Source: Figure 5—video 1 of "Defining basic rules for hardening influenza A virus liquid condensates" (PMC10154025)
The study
The authors change temperature, the concentration of inclusion components, or the interactions between viral ribonucleoproteins (vRNPs) in infected cells, and ask how each affects the physical properties of the cytosolic viral inclusions, where vRNPs gather together with the host protein Rab11a.

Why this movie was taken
It is the condition with endogenous Rab11a levels, to be compared with cells overexpressing GFP-Rab11a. Live human A549 cells were infected with PR8 influenza virus (MOI 10) and transfected at the same time with mCherry-NP; imaging was late in infection (about 16 h; the figure legend says 12–16 h). Red/orange is mCherry-NP, the viral nucleoprotein, used as a proxy for vRNPs. Green is most likely free GFP, stably expressed in the control line (the video caption does not name it). Single merged panel; no drug is mentioned. The yellow box marks a region chosen by the authors. Acquired at 1 s per frame; the printed clock runs from 0 to 39 s. Some of the file's 60 frames are repeats. Scale bar 10 µm.

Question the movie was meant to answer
How do the NP-labelled inclusions behave over time, and what happens, if anything, when they come near one another?

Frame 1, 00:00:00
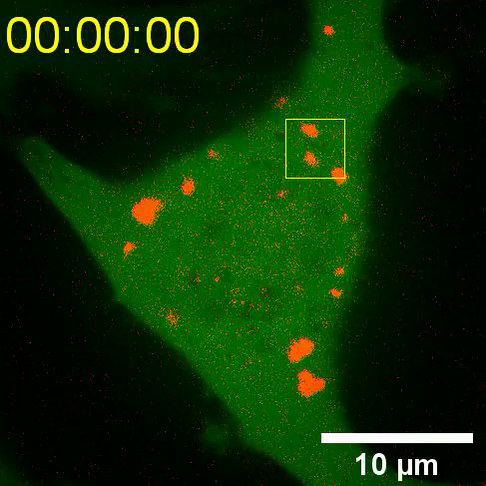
This A549 cell is late in infection, and its viral genome segments have gathered into cytosolic condensates. From other work, each of influenza's eight RNA segments is wrapped in NP and carries a polymerase, forming a vRNP. The vRNPs are made in the nucleus, exported, and bound through the polymerase to Rab11a on recycling-endosome membranes. Multivalent contacts among vRNPs and Rab11a vesicles are thought to build inclusions that bring different segments together for genome assembly before budding.

Here mCherry-NP is concentrated in about a dozen separate bodies, from roughly 0.5 to 2 µm across, spread around the cell periphery and into its extensions. The fainter NP speckle in the middle may be nuclear NP or dispersed vRNPs; no nuclear boundary is clear. The probable free GFP fills the cell evenly, as a soluble protein would, and outlines it without marking Rab11a.

With Rab11a at its endogenous level, the experiment asks whether these bodies behave like liquid: do they move, merge and round up on contact, or separate again? The two boxed inclusions sit about 2 µm apart, centre to centre, still distinct. Several larger bodies are lobed, which could reflect recent merging, clustering or deformation; one frame cannot tell which.

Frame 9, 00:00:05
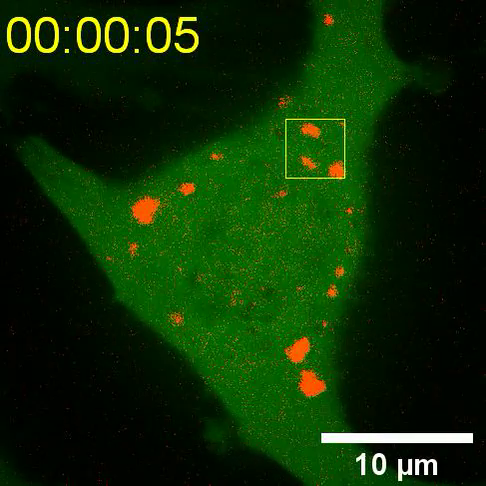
The inclusions are jostling and changing shape without yet meeting. The largest bodies hardly move, while several smaller ones shift by a few tenths of a micrometre. The one in the upper cell extension travels furthest, about 0.7 µm outward along it in 5 s. At roughly 0.14 µm/s, that could be slow or interrupted microtubule transport of attached Rab11a vesicles, cytoplasmic flow or confined diffusion; the path is too short to tell.

In the box, the lower inclusion stretches and moves slightly away from the upper one. A third inclusion, at the box corner, drifts about 0.4 µm inward and narrows its gap to the lower one to about 1.9 µm, so it is now also a possible partner.

The lowest large body loses most of its notch within about 2 s, but the notch partly reopens by 5 s and the body ends no rounder than it began. It is clearly deformable, as a liquid-like condensate should be, yet surface tension acting alone would keep rounding it. Something in its surroundings probably reshapes it too, although rotation or a focus change could look similar.

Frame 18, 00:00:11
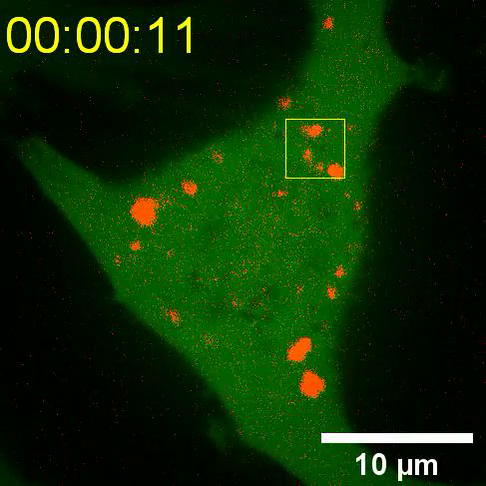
The lower boxed inclusion is coming apart rather than fusing. It stretches into a bent strand, thins in the middle from about 9 s, and by 11 s its NP sits in two dim clusters about 1.1 µm apart. One lies closer to the upper inclusion, now about 1.7 µm away; the other has moved to about 1 µm from the nearly stationary corner inclusion. Splitting within seconds suggests weak cohesion, with vRNPs and Rab11a vesicles able to separate under small forces. Opposing motor pulls or moving membranes could supply these, but neither is labelled. Two loosely attached inclusions drifting apart, or a link leaving focus, would look similar.

Elsewhere, the lowest large body and the big one on the opposite side become rounder, consistent with liquid-like relaxation, while the body beside the lowest one stays elongated. The inclusion in the upper extension slips back about 0.2 µm, which weakens the case for sustained outward transport.

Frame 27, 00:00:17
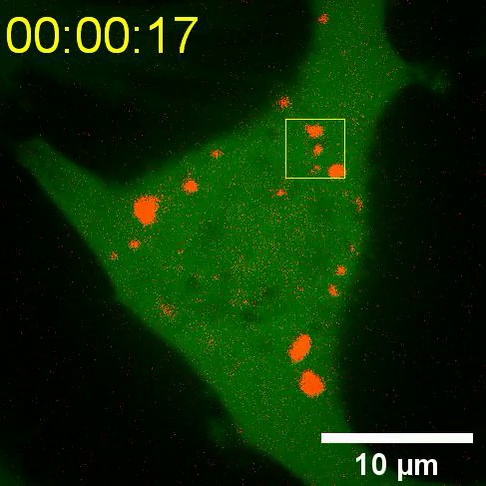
The two halves of the divided inclusion have become clearly separate bodies, and one is now closing on a new partner. The link between them is gone by about 13 s. The upper daughter gathers into a compact spot and moves about 0.7 µm, narrowing its gap to the upper inclusion from 1.7 to about 1.3 µm, centre to centre. They have not touched. The lower daughter has a near miss of its own: at 14–15 s the corner inclusion pushes a lobe toward it and almost closes the gap, then draws back, leaving them about 1.3 µm apart. Proximity alone has not led to fusion, and the lower daughter then dims, either losing vRNPs or leaving focus.

Compaction of the upper daughter suggests that its vRNPs and Rab11a vesicles still cohere after splitting. Its approach could be motor-driven or passive motion along a shared membrane or filament network.

The lowest large body is oval again, and its neighbour remains elongated. This weakens my earlier reading of steady rounding under surface tension: these bodies may be continually deformed by their surroundings, or simply rotating.

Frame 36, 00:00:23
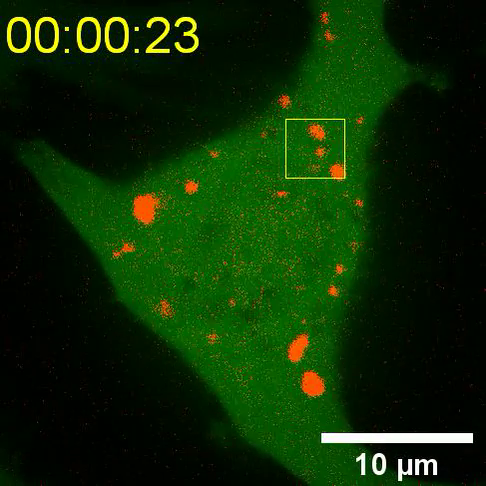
Two small inclusions at the cell margin, beside the big body on the side opposite the boxed edge, have now made contact, the first clear approach-to-touch in this movie. They keep about 1.5 µm apart until 20 s, then close to roughly 0.8 µm in 3 s, mainly because the larger one moves. By 23 s they form one uneven, linked strand. This burst after a pause fits motor-driven transport of attached Rab11a vesicles; in earlier work, depolymerising microtubules greatly reduced fusion and fission of these inclusions, while actin disruption did not (PMC6456594). Flow or membrane movement could also do it here. Contact isn't yet fusion: the vRNPs have not pooled into one rounded body.

In the box, the upper inclusion reshapes toward the upper daughter and they nearly touch at 22 s, but they are still separate at 23 s, about 1.4 µm centre to centre. The approach has stalled. The lower daughter has faded to diffuse speckle, through dispersal or defocus.

In the upper extension a second NP spot appears at 21 s, about 1.4 µm from the first. The first neither stretches toward it nor loses signal then, so the newcomer probably rose into focus rather than split off. The largest bodies stay put, but the one beside the lowest is drawn out to about twice as long as wide by 19–20 s before shortening slightly.

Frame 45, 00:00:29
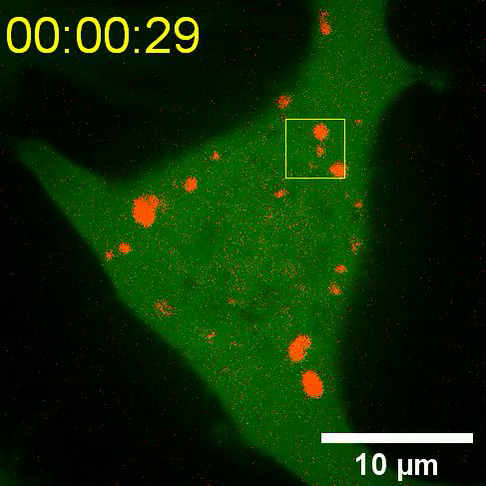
The contact between the two small marginal inclusions proves transient. Their NP strand has already broken by 24 s, and by 29 s they are compact bodies about 1.2 µm apart, the smaller one having moved further toward the cell edge. My earlier "touch" was therefore a brief encounter without fusion. The vRNPs and Rab11a vesicles probably made too few lasting contacts to resist being pulled apart, although the two may also have passed at different depths.

In the upper extension the opposite happens: two NP spots about 1.4 µm apart at 24 s draw in to about 1 µm by 26 s and link into one elongated body by 28–29 s. Both dim together at 25 s and the joined body then carries about twice their NP signal at 24 s, so material is also moving through the focal plane. It has not rounded, so this could be early fusion, docking or overlap.

In the box, the upper inclusion becomes rounder while its neighbour stays distinct about 1.3 µm away, so the approach remains stalled.

The big body opposite the box gains a side lobe where there was a faint NP fringe, the body beside the lowest one bends, and the lowest itself lengthens from about 1.2 to 1.5 times its width. Even the nearly stationary inclusions keep deforming, whether by internal rearrangement, vesicle arrival or rotation.

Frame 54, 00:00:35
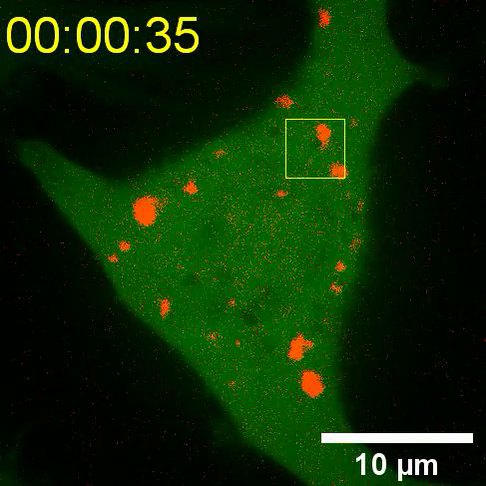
The stalled approach in the box ends in apparent fusion. The upper daughter closes on the upper inclusion by about 31 s, a narrow NP bridge joins them at 32 s, and by 35 s they form a single teardrop about 1.6 µm long. Unlike the brief marginal encounter, this link persists and the daughter shortens into its partner, as expected if vRNPs and Rab11a vesicles rearrange after contact. Because this daughter split from the lower inclusion earlier, fission followed by fusion has probably passed vRNPs from one inclusion to another, which could help different genome segments meet. Overlap in depth remains possible, and rounding is incomplete.

The elongated body in the upper extension shortens from about 1.6 to 1.2 µm, which favours early fusion over simple docking. The big body opposite the box loses most of its side lobe, while the one beside the lowest body becomes more lobed, so relaxation still competes with deformation. The marginal pair stays apart, about 1.1 µm, showing again that proximity isn't sufficient.

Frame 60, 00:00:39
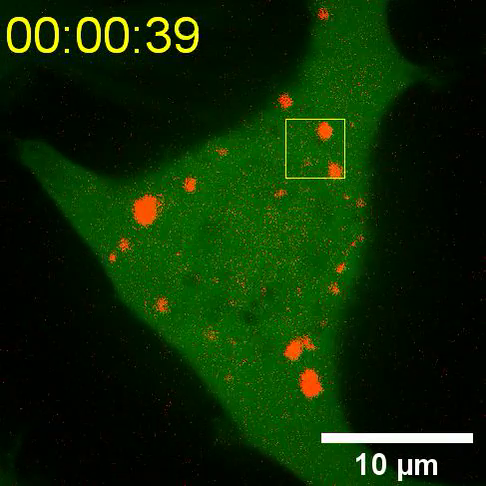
The boxed pair completes what looks like fusion: the teardrop draws in its tail and becomes a nearly round body, shortening from about 1.6 to 1.3 µm by 39 s. From first bridge to rounding takes about 7 s, as expected if vRNPs and Rab11a vesicles can rearrange freely enough for surface tension to restore a compact shape. Its NP signal holds steady until 37 s, while the tail is already shrinking, which supports merging; it then falls by about a tenth, so loss from focus may contribute to the last step. The corner inclusion stays separate, about 2.7 µm away, while faint NP speckle reappears near where the lower daughter vanished, so that daughter may have defocused rather than fully dispersed.

The body in the upper extension also shrinks, to about 0.8 µm, but it loses about half its NP signal in these 4 s, so focus loss weakens it as evidence of fusion. The body beside the lowest one does the reverse: the hooked side arm it already had at 35 s lengthens into a curved extension still attached at 39 s, perhaps an early split. With endogenous Rab11a, these inclusions thus remain dynamic: some encounters fuse, others separate, and the marginal pair stays apart.

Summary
Late in infection, vRNPs gather with Rab11a vesicles (known from other work; Rab11a is not labelled here) into cytosolic condensates, reported by mCherry-NP. Over 39 s these inclusions stayed dynamic. The largest barely travelled but kept changing shape, while smaller ones moved in short, irregular steps.

In the box, the lower inclusion stretched and thinned from about 9 s, and by 13 s its two parts had separated. The upper daughter compacted, approached the upper inclusion, stalled at about 1.3 µm from 17 to 29 s with a near-touch at 22 s, bridged to it at 32 s and formed a nearly round body by 39 s. The lower daughter nearly met a lobe of the corner inclusion at 15 s, then faded, perhaps by defocus. At the margin, two small inclusions touched at 23 s and parted by 24 s. In the upper extension, two NP spots joined by 29 s, but focus changes before and after make that case weaker.

Weak, rearrangeable contacts probably let inclusions exchange vRNPs, while transport, flow or membrane movement brings them together and pulls them apart. In earlier work, nocodazole greatly reduced fusion and fission and latrunculin did not (PMC6456594), and fusion and fission were seen on the ER (PMC10695400); neither microtubules nor ER is labelled here.

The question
Partly answered. With endogenous Rab11a, the inclusions move, deform, split and sometimes appear to fuse. The clearest case is the boxed pair: separate at 29 s, bridged at 32 s, a teardrop at 35 s and nearly round at 39 s, consistent with liquid-like coalescence. The pair's NP signal stays steady from 29 to 37 s, as merging predicts, then falls by about a tenth. Splitting is shown at 9–13 s. Nearness alone does not guarantee fusion: the marginal pair touched at 23 s and separated, the corner inclusion stayed apart after its near miss, and the two large bodies, 2.3 to 2.6 µm apart, never merged. One optical plane cannot exclude overlap or focus changes, NP is only a proxy for vRNPs, and one cell without the GFP-Rab11a comparison cannot show how Rab11a level matters.

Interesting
1. One inclusion split and a daughter joined a different inclusion. Such relay could mix genome segments. I am fairly confident of the sequence but not of material transfer. Photoconverting NP in one inclusion, with fast volumetric imaging, would test transfer; segment-specific RNA labels would test mixing.

2. The large bodies never settle into a steady shape. The lowest rounds up until 11 s, then becomes oval, about 1.5 times as long as wide by 29 s; the one beside it stretches to twice its width at 19–20 s, bends by 25 s and puts out an arm from about 32 s. Active forces or vesicle traffic may work against surface tension. The deformation is clear, its cause unknown; rotation could contribute. Imaging in three dimensions with labelled microtubules, ER and Rab11a, before and after acute nocodazole or ATP depletion, would help separate these.

3. Several small NP spots lie roughly in line along the cell edge below the box, possibly on a shared filament or membrane. One joined the row by moving about 1.3 µm outward in the first 14 s, including a step of nearly 0.5 µm in 1 s, and then stayed there. Confidence in a shared track is low, since the cell edge could impose the line. Tubulin, actin and ER markers, with track alignment compared against randomised positions, would test it.

